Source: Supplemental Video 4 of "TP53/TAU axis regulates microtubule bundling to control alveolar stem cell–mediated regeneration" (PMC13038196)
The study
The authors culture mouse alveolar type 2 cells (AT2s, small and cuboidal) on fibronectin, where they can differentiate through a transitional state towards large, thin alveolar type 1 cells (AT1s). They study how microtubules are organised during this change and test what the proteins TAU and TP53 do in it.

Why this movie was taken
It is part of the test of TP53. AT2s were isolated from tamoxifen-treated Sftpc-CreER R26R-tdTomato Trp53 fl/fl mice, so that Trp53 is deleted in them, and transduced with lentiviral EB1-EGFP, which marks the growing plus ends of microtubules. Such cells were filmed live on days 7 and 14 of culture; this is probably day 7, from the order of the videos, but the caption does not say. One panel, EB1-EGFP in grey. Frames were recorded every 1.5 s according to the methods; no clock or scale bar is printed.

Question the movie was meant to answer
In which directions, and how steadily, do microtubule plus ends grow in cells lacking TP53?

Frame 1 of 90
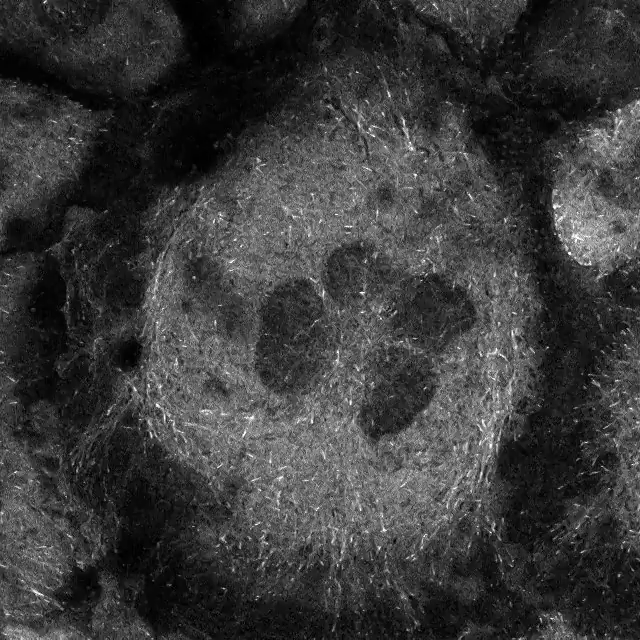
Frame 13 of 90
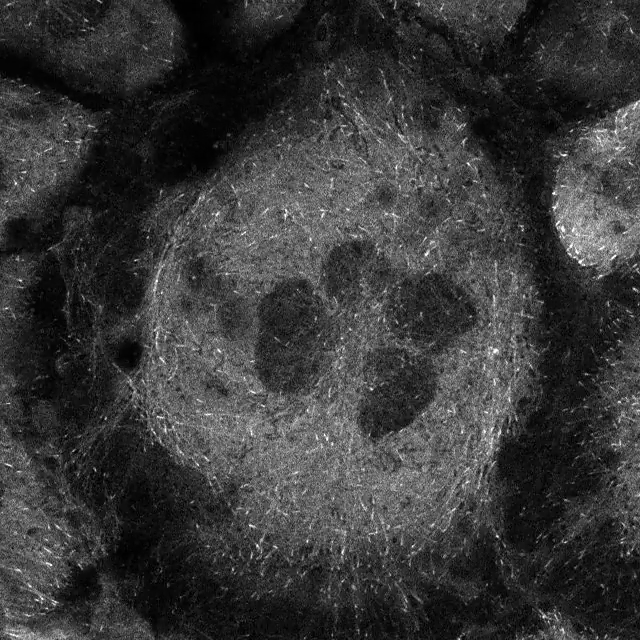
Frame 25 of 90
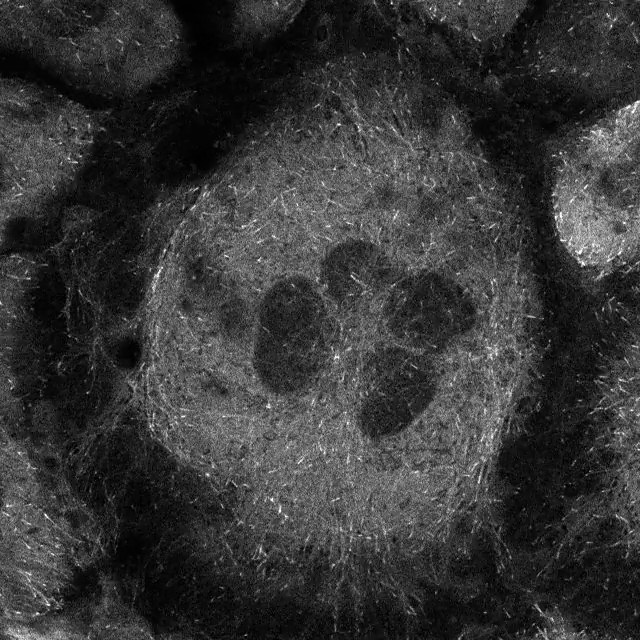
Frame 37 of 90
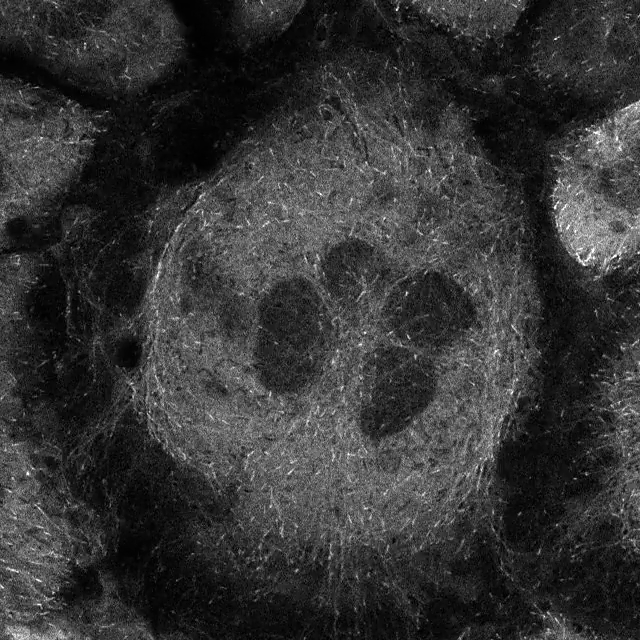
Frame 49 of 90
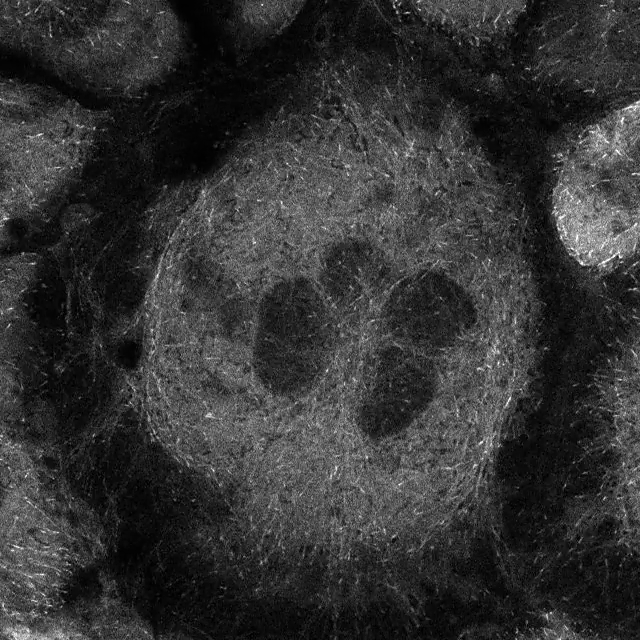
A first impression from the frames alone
One cell carries two microtubule layouts: mixed-polarity bundles along sharp flanks and an outward radial array at a diffuse margin. Seen: ends run both ways along sharply outlined, convex flanks, whereas at the lower margin, where the signal fades gradually into a dim zone, nearly all tracked ends grow outward. Both layouts outlast individual growth events. Inference: the type of border (lifted or contractile edge versus thin spreading edge) may select bundle polarity locally. Averaging comet direction over the whole cell would hide this, which bears directly on the question of direction and steadiness.

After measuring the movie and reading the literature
Microtubules: two-way along flanks, outward at ends
In one large multinucleate lung cell lacking TP53, growing microtubule tips run both ways along the curved sides but almost only outward at the top and bottom; the movies do not show that the kind of cell edge causes this.

No cause could be tested: the movies have no actin, adhesion, centrosome or depth data, and nothing was perturbed. What can be tested is where tips grow.

In the one fully imaged cell of this movie, two layouts are present. At the lower margin 43 tips run away from the cell middle and 4 toward it, continuing into the dim zone (13:1). On the two flanks the count is 56:28. Kymographs that need no tracking agree: flank segments lie on average 0.08 from an even split, lines at the ends 0.17 to 0.30. The difference survives stricter detection. Exceptions: the third lower line is only 0.59, and flank polarity is locally biased, 99 same and 57 opposite pairs. The upper margin is outward too (46:2), so the lower margin is not special.

That border type selects polarity is not shown. For it, sharper sectors of this cell have fewer outward tips, and in the control day 7 cell border-parallel tips are less co-directed at the sharp edge than elsewhere (0.62 against 0.88). Against it, both narrow-border neighbours measured send 72 tips outward and 1 inward, and all five kymograph segments of the control's sharp edge run one way.

I first wrote that tips running along a border are mixed in general. A direct test refuted this: such tips are mostly co-directed in neighbours (613 same, 130 opposite pairs). The statement now covers only the flanks counted.

A centre-out array deflected along the side walls is my leading guess, below even odds. Both ends are outward and three of four flank ends lean away from the middle, but tracks are more biased near mid-height than beyond it, the reverse of the prediction.

The remark about averaging holds in this cell: directional concentration is 0.04 overall, about 0.7 at either end and about 0.25 on the flanks. The paper draws its control kymograph on one radial line and shows one interior box for the mutant; it reports premature bidirectional growth in mutants. This movie contains both patterns. That does not refute the paper, which used three replicates.

The flank pattern repeats, weakly, in 1 of 3 testable movies, video 5. The nearest opened paper links comet angle at the border to microtubule alignment in fly epidermis. Only the signed map of one cell is left as new. The decisive test is signed angle to the local edge in shape-matched control and mutant cells.

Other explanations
1. Border type selects polarity: about 20%. For: sharper sectors of this cell have fewer outward tracks (Spearman -0.64, p=0.03, 12 sectors; the matching co-direction test gave -0.52, p=0.08; video 5 gave -0.59, p=0.09, with unreliable tracks). In video 2 border-parallel tracks are less co-directed at the sharp edge, 0.62 [0.50-0.75], than elsewhere, 0.88 [0.80-0.94]. Against: 2 of 2 narrow-border neighbours measured with tracks (8 and 11.5 px) send 72 tips outward and 1 inward and their border-parallel pairs are 95 same, 0 opposite; video 2's sharp-edge kymograph is one-way. Sharpness is confounded with tangential layout and cell shape.

2. Local nucleation or antiparallel bundling at flanks: about 20%. Untested: needs minus-end or gamma-tubulin label.

3. Lower streaks belong to a cell underneath: about 10%. For: no z-stack; only 2 tracks caught crossing the mask edge (both outward). Against: smooth fade 99 to 16, streaks continuous in the kymograph, and 43:4 mostly inside the bright body.

4. Two layers overlapping in one section at the flank: about 10%. Untested.

5. Tracking artefact: under 3%.

TP53 loss as the cause: cannot tell; one control cell of a different shape.

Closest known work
Nearest: PMC5093320 (opened). Drosophila epidermis: EB1 comets meeting the border at under 30 degrees mostly zip along it, over 60 degrees mostly undergo catastrophe; cell shape explains alignment. Same: border geometry sets tangential versus end-on layout. Differs: fly tissue; passages read concern alignment, not the sign of growth along flanks.

PMC3404095 (opened): U2-OS cells, EB3 growth near the edge is perpendicular in controls and parallel with active Rac1. Same: edge state changes orientation. Differs: sign of parallel growth not measured in the passages read.

PMC6698575 (opened): 3T3 fibroblasts, growth direction differs by cell zone; active edges hold more ends than stable ones; parallel dynamic 'bundles' run along the margin. Differs: cell type, no TP53 deletion.

Left as new: only the signed map of flank against end in one Trp53-deleted alveolar cell, weaker in a second.

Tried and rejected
Border-parallel tips are always mixed: rejected. Edge sharpness alone as selector: not supported, 2 of 2 narrow-border neighbours against. Simple deflected array with mixing concentrated at mid-height: tracks against it, kymograph segments partly for it. My first draft said video 2 contradicts the edge rule outright; corrected, since its sharp edge is one-way by kymograph but less co-directed than its other edges by tracks. Track-based sectors of video 5 dropped. Video 2 beyond about frame 90 unused, near-duplicate frames. A check failed on a syntax error.

